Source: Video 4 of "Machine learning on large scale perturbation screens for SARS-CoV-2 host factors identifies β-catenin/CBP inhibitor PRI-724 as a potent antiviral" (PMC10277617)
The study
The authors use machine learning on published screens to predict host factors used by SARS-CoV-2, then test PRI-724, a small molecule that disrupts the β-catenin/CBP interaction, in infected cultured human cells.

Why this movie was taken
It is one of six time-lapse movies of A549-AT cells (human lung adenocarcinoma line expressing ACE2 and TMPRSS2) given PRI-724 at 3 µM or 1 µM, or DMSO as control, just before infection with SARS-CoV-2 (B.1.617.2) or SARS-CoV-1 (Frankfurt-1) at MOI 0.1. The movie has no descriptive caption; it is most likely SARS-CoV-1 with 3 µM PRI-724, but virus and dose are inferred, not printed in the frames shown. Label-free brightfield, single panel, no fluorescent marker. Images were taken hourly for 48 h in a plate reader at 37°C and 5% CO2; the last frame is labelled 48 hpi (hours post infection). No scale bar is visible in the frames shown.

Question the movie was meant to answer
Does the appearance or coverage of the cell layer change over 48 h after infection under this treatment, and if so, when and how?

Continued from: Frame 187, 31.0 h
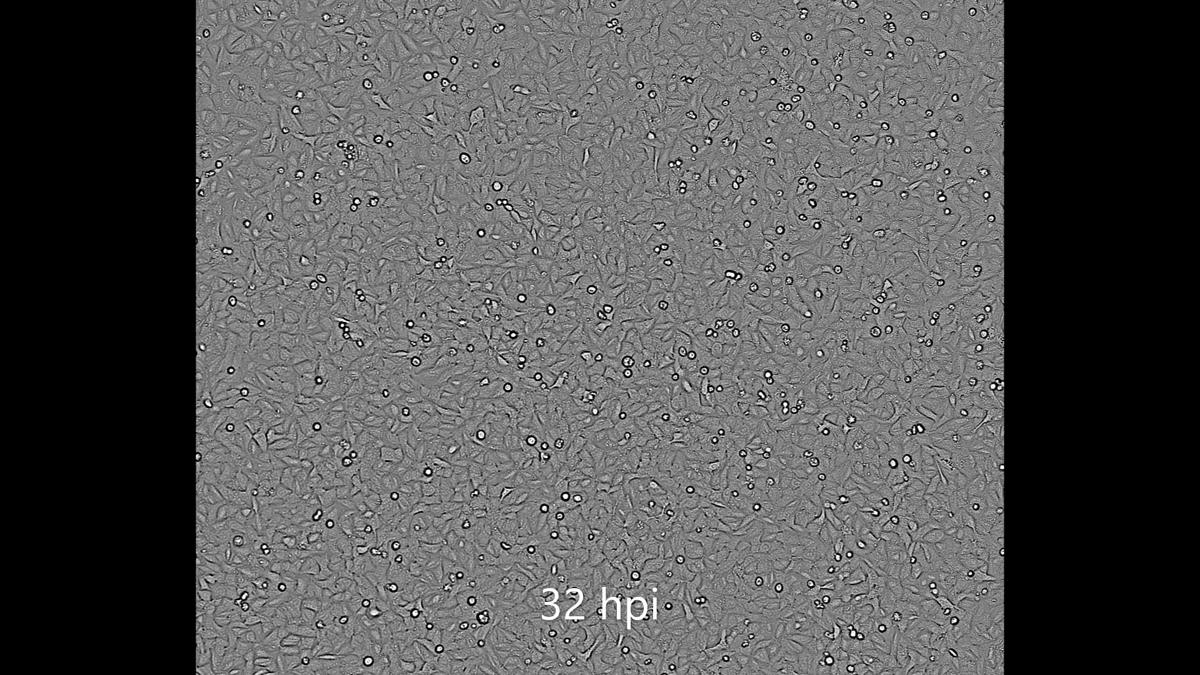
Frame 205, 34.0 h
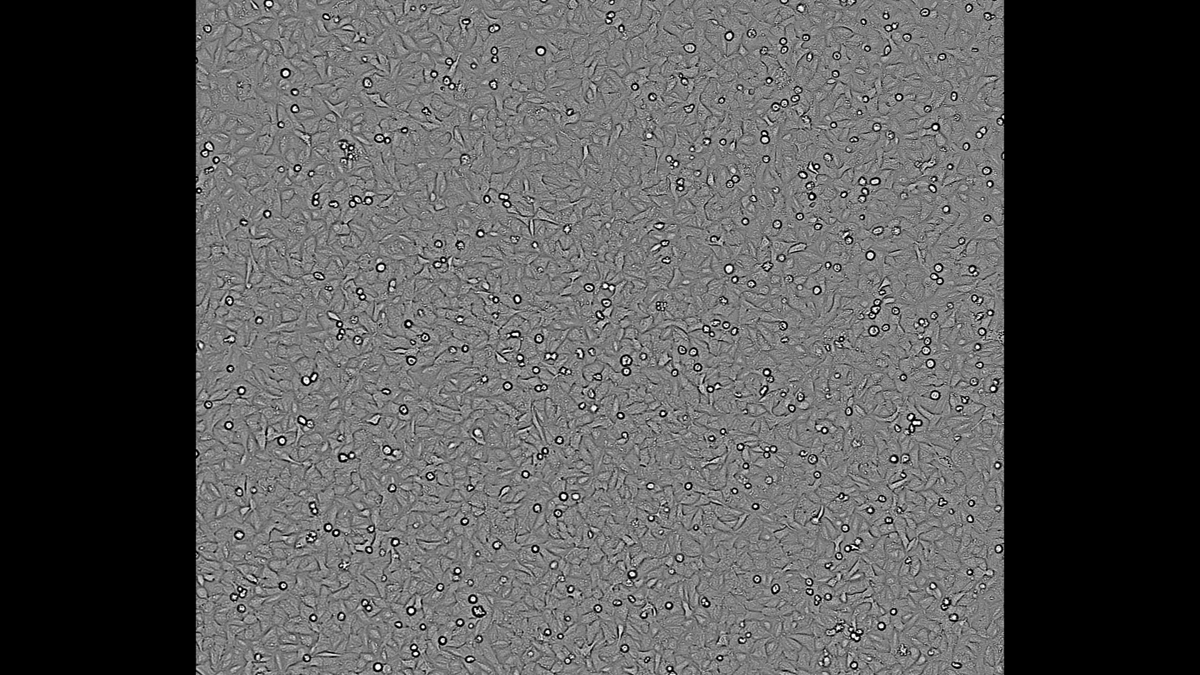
The layer is still pairing division with scattered death, and it remains closed at 34 h, while rounded bodies increase from about 350 to 410 across the field. One large sphere gives way by 33 h to bright, angular cells that flatten further, as expected for daughters respreading. Elsewhere a touching pair appears by 34 h where no round cell stood before, probably a division completed between images. Another rounded body, traceable in place back to a touching pair at 5 h, loses its sharp dark rim and begins to flatten by 34 h. After some 28 h, slow mitosis is unlikely; a live, loosely attached or arrested cell reattaching would fit, so not every long-rounded body is dead.

Apoptosis-like loss also continues. A blebbed cell beside the respreading cells tightens into a compact body over three hours, while a ragged cell fragments by 33 h and its pieces condense by 34 h. A separate cell becomes a rosette of blebs within the last hour.

The possible mid-field focus still contains dying cells, but its flat neighbours show no outward-moving loss. A small group of irregular round bodies near one edge, already there at 30 h, holds its place without opening a gap; drug toxicity, infection or settled remnants could explain it.

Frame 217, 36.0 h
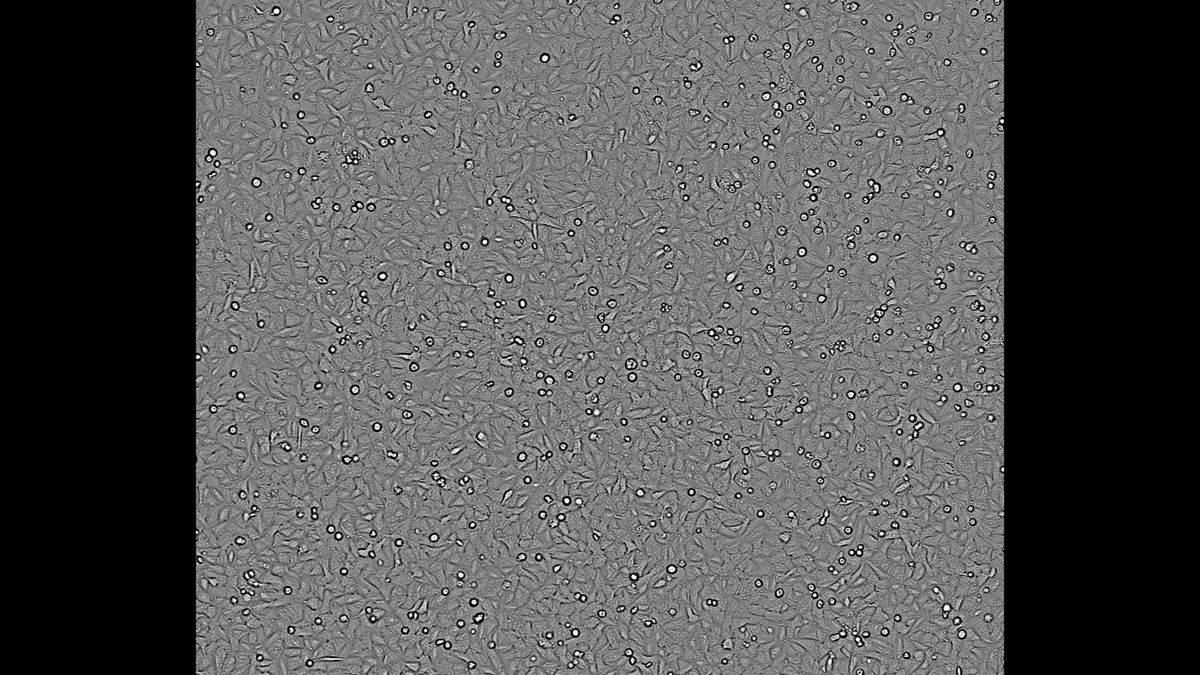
The layer still shows division beside scattered death and stays closed at 36 h. One blebbed cell at 34 h is a compact round body by 35 h and remains so, and a larger lobed cell draws in by 36 h, both consistent with apoptosis. Another cell breaks into blebs between 35 and 36 h beside bright spheres that hold their places. Those spheres have stayed round since about 27 h, far longer than a mitosis, so they are probably loosely attached, arrested or dead. Such long-lived bodies now make up most of the roughly 440 rounded ones in the field, nearly three times the number at 10–15 h.

A small group of round cells gathers within an hour by 35 h. One large sphere in it looks like a pair by 36 h, probably dividing, while its neighbours turn irregular, as in early death. Mitosis and dying cells thus occur side by side, so the cluster alone does not mark infection.

The irregular group near the edge persists, and a granular cell now lies beside another older cluster. Neither has opened a gap, so widespread cytopathic damage remains absent, though slower or local viral spread cannot be excluded.

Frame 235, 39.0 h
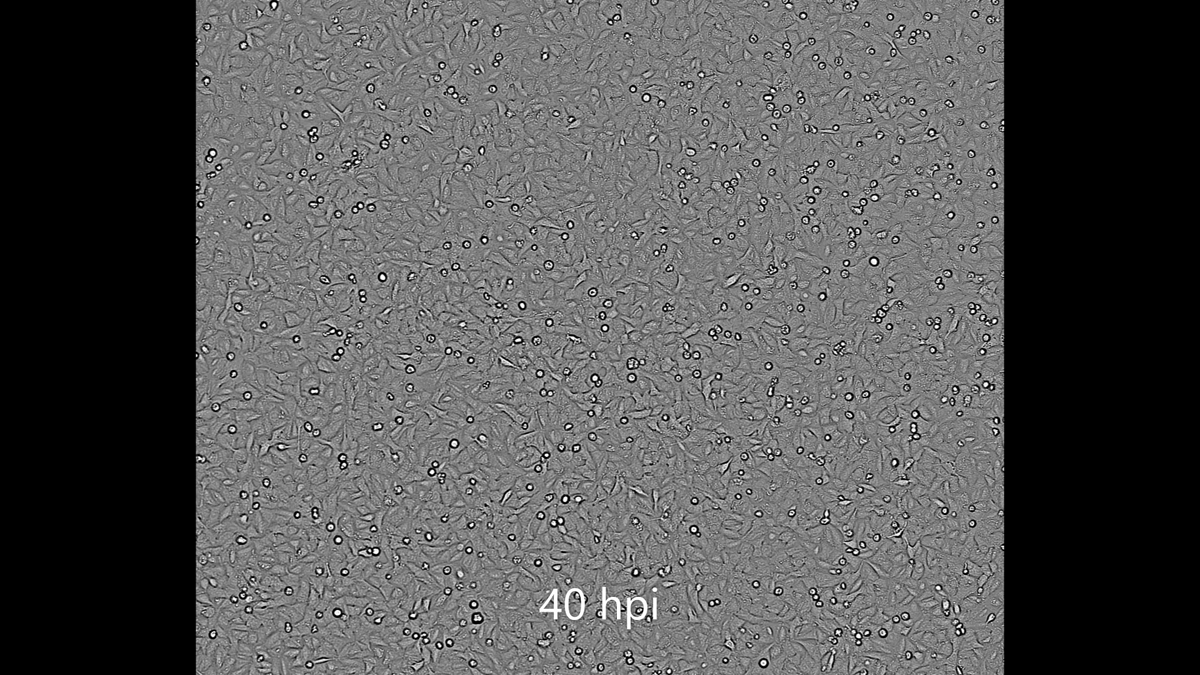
The layer still exchanges cells through division and scattered death, and it stays closed at the printed 40 hpi. One flat cell has partly rounded by 38 h and is a large smooth sphere an hour later, most likely entering mitosis. Another bright, angular cell becomes a rounded touching pair by 39 h, probably a division, while a large sphere at 36 h gives way to angular cells, as expected for respreading.

In the cluster formed at 35 h, the ragged cell tightens into a compact body within an hour, consistent with apoptosis. Its two bright neighbours persist for three hours, but one becomes less round, so it may be reattaching rather than dying. Elsewhere a compact body breaks into blebs by 39 h.

Round bodies now also gather near one edge by 38–39 h. Local infection, drug toxicity or drifting remnants could explain this, but the adjacent sheet has not retracted. Damage therefore remains cell by cell, without an expanding cytopathic front; virus yield is still unseen.

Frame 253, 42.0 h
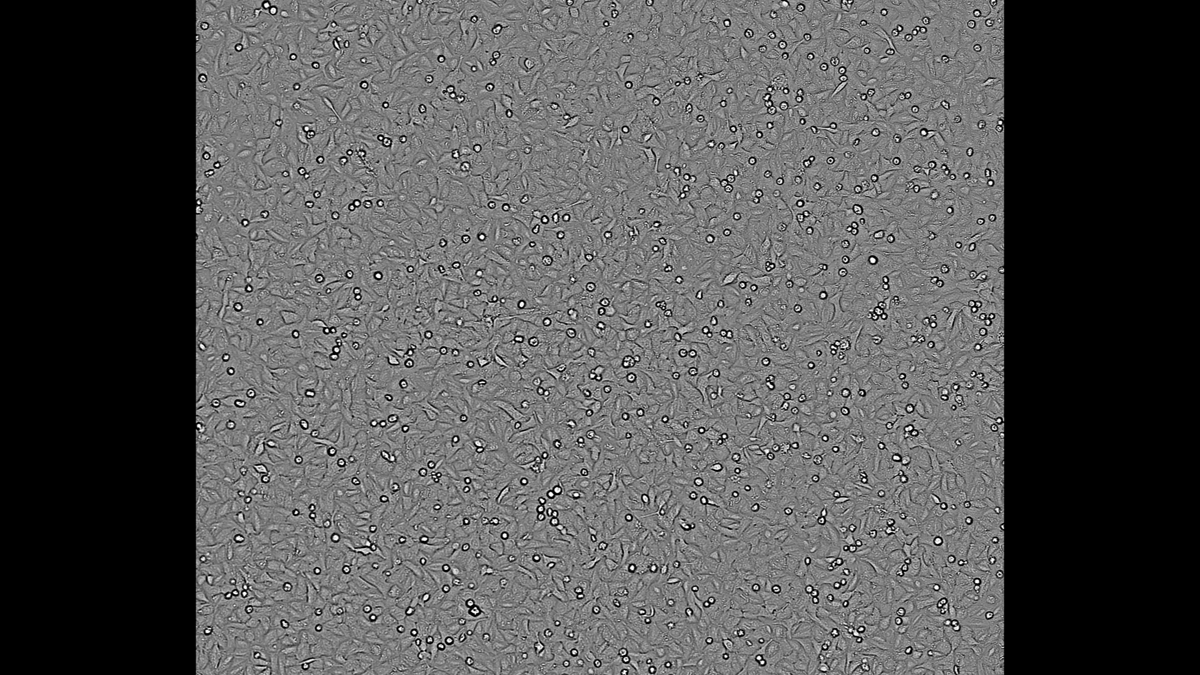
The layer is still dividing and losing scattered cells, and it remains closed at 42 h, while rounded bodies resume their rise from about 430 to 490 across the field. One large sphere at 39 h has given way to a touching pair by 40 h, most likely a division. Another sphere appears at 41 h and is gone an hour later, which fits quick mitosis or drift.

Death continues at separate sites. A bright, irregular raised cell at 41 h gives way to compact bodies, and a round body elsewhere is replaced by a granular, blebbed patch by 42 h, both consistent with apoptosis.

The clearest local change is a string of about seven round cells in the lower part of the layer. Two spheres there at 39 h become three by 40 h, and more join by 41 h, then rearrange. That mobility suggests loosely attached cells collecting, perhaps with some neighbouring divisions. Early local infection is possible, but the flat cells beside them have not retracted, and the cells uncovered where the label stood are also spread. Late, slow viral spread remains possible.

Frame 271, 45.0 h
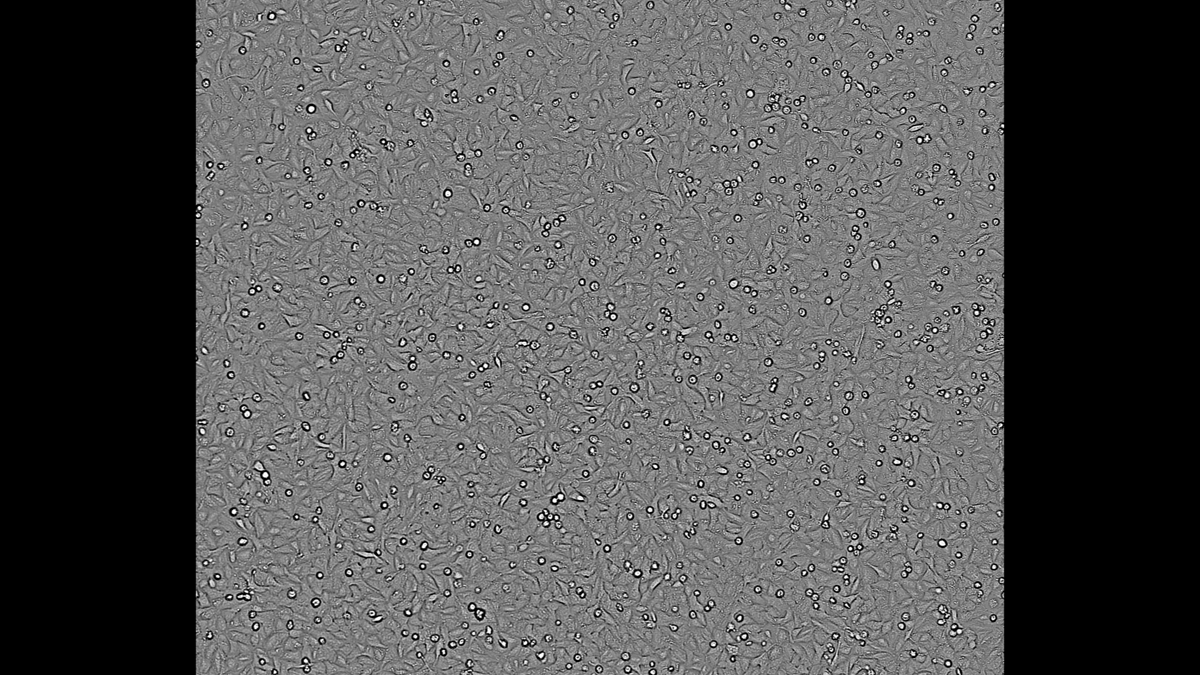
The layer still divides beside scattered death and remains closed at 45 h, with rounded bodies levelling off near 500–520 across the field. One bright, angular cell at 42 h is a sphere at 43 and 44 h and a touching pair by 45 h, so a cell this late in treatment can still complete what is probably mitosis. Another angular cell is round at 43 h and gone an hour later, probably respread or drifted.

Death follows two courses. One cell turns granular and blebbed by 44 h and compacts within the hour, consistent with apoptosis. A lobed body instead breaks up at 44 h, leaving small granular fragments. It had stood in place since its cell blebbed at 15 h, so this is probably the late disintegration of a remnant that persisted for more than a day.

The string flagged at 42 h contracts into a tight clump with a separate pair nearby. It rearranges without obviously recruiting its flat neighbours, which favours loose cells aggregating over an expanding infection focus. Limited cytopathic spread still fits, though silent replication cannot be judged here.

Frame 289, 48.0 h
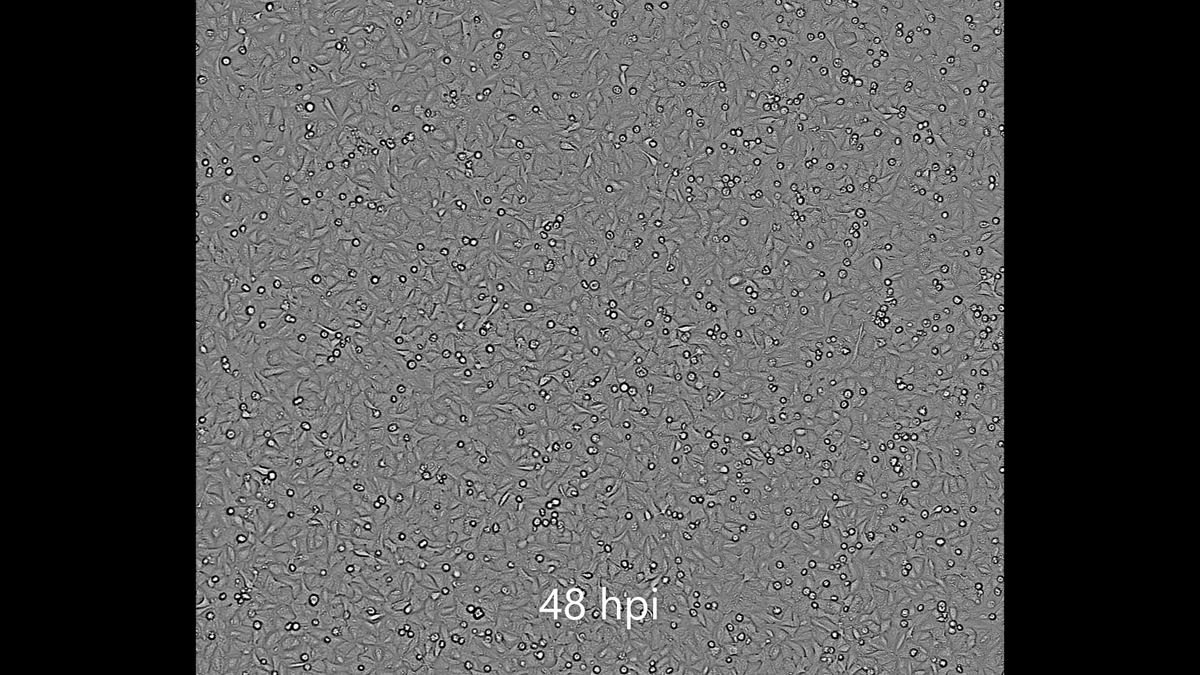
The layer reaches the printed 48 hpi still closed, with dispersed turnover rather than spreading destruction. Between two persistent round bodies, a cell has become a large raised dome by 47 h and a bright sphere by 48 h, probably entering mitosis, although no division is seen.

Death remains local. One granular cell condenses into a compact body by 47 h and stays compact, consistent with apoptosis. Elsewhere a ragged cell becomes a larger granular sphere that persists, perhaps a slower death. The clump flagged at 45 h loosens again without losing its flat neighbours, strengthening the interpretation of loosely attached cells.

Over 48 h, then, cells round, divide and die, and small long-lived round bodies accumulate to about 520 across the field, three times the number at 16 h, but no expanding bare area develops. Companion wells that look like drug-free controls have by now lost most of their sheet to fusion and detachment. That contrast fits protection by PRI-724 and argues against overwhelming drug toxicity, but the conditions are inferred and no virus is measured here.

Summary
A549-AT cells carry the receptor and protease that let the virus enter. At MOI 0.1, widespread damage requires spread from the first infected cells, while the layer's fate also depends on cell division, death and PRI-724. The cells start nearly confluent with about 340 rounded cells in the field, many apparently dividing. Most of this rounding subsides by 4 h and reaches about 150 by 7 h, where it stays until about 15 h. Probable divisions continue at a low rate throughout (a touching pair still forms by 45 h), while single cells bleb and condense within an hour or a few, consistent with apoptosis.

From about 16 h round bodies accumulate across the whole field: about 225 at 23 h, 360 at 30 h, 440 at 36 h and 520 at 48 h, with little net gain after 43 h. Most are small and stay put, so they are probably dead, arrested or loosely attached cells rather than mitoses. The flat cells remain spread between them, and no expanding infection focus or large fused area appears.

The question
Coverage does not visibly change: no bare area opens in any of the 49 hourly images. Appearance does change. Rounded cells fall by more than half between 2 and 7 h, stay few until about 16 h, then rise about threefold by 48 h, without local clearing. The companion movies give the contrast. If they run from high dose to no drug for each virus, as their graded damage suggests, the drug-free partner of this well fuses and opens from about 23 h and is mostly bare by 44 h, while the lower-dose well opens from about 39 h. Untreated A549-AT cells infected with SARS-CoV-2 are reported to show cytopathic damage from about 12 h [PMC8362758]. PRI-724 thus probably delays or limits cytopathic spread in a dose-dependent way. The movies print no condition, show one field each and measure no virus, so confirmation needs titres and uninfected treated cells.

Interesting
1. The late rise looks unrelated to viral destruction. The matching movie of the other series, also mostly intact, rises almost identically (from about 130 at 16 h to 510 at 48 h), whereas the wells that lose most of their sheet show no such steady accumulation of long-lived bodies. Drug-induced death or shedding from a crowded layer is therefore more likely than slow infection, but not proven. Caspase-3/7 and membrane-permeability dyes, a wash, and nucleocapsid staining in infected and uninfected treated cells would separate these.

2. The early fall is graded across the six wells: at 7 h, rounded cells number about 130–150 in the two most intact wells, 190–210 in the intermediate pair and 350–460 in the two most damaged. This precedes visible damage, so PRI-724 probably slows entry into mitosis within hours. It is reported to arrest hepatocellular carcinoma cells in G0/G1 [PMC12609419]. Phospho-histone H3 staining and a nuclear reporter across doses would test this.

3. Round bodies can last longer than a day. One touching pair at 5 h stays a rounded body until about 33 h and then begins to flatten, so some are alive; one cell that blebs at 15 h leaves a lobed body that breaks up only at 44 h. Counts of round cells thus record accumulated history, not current death or mitosis.

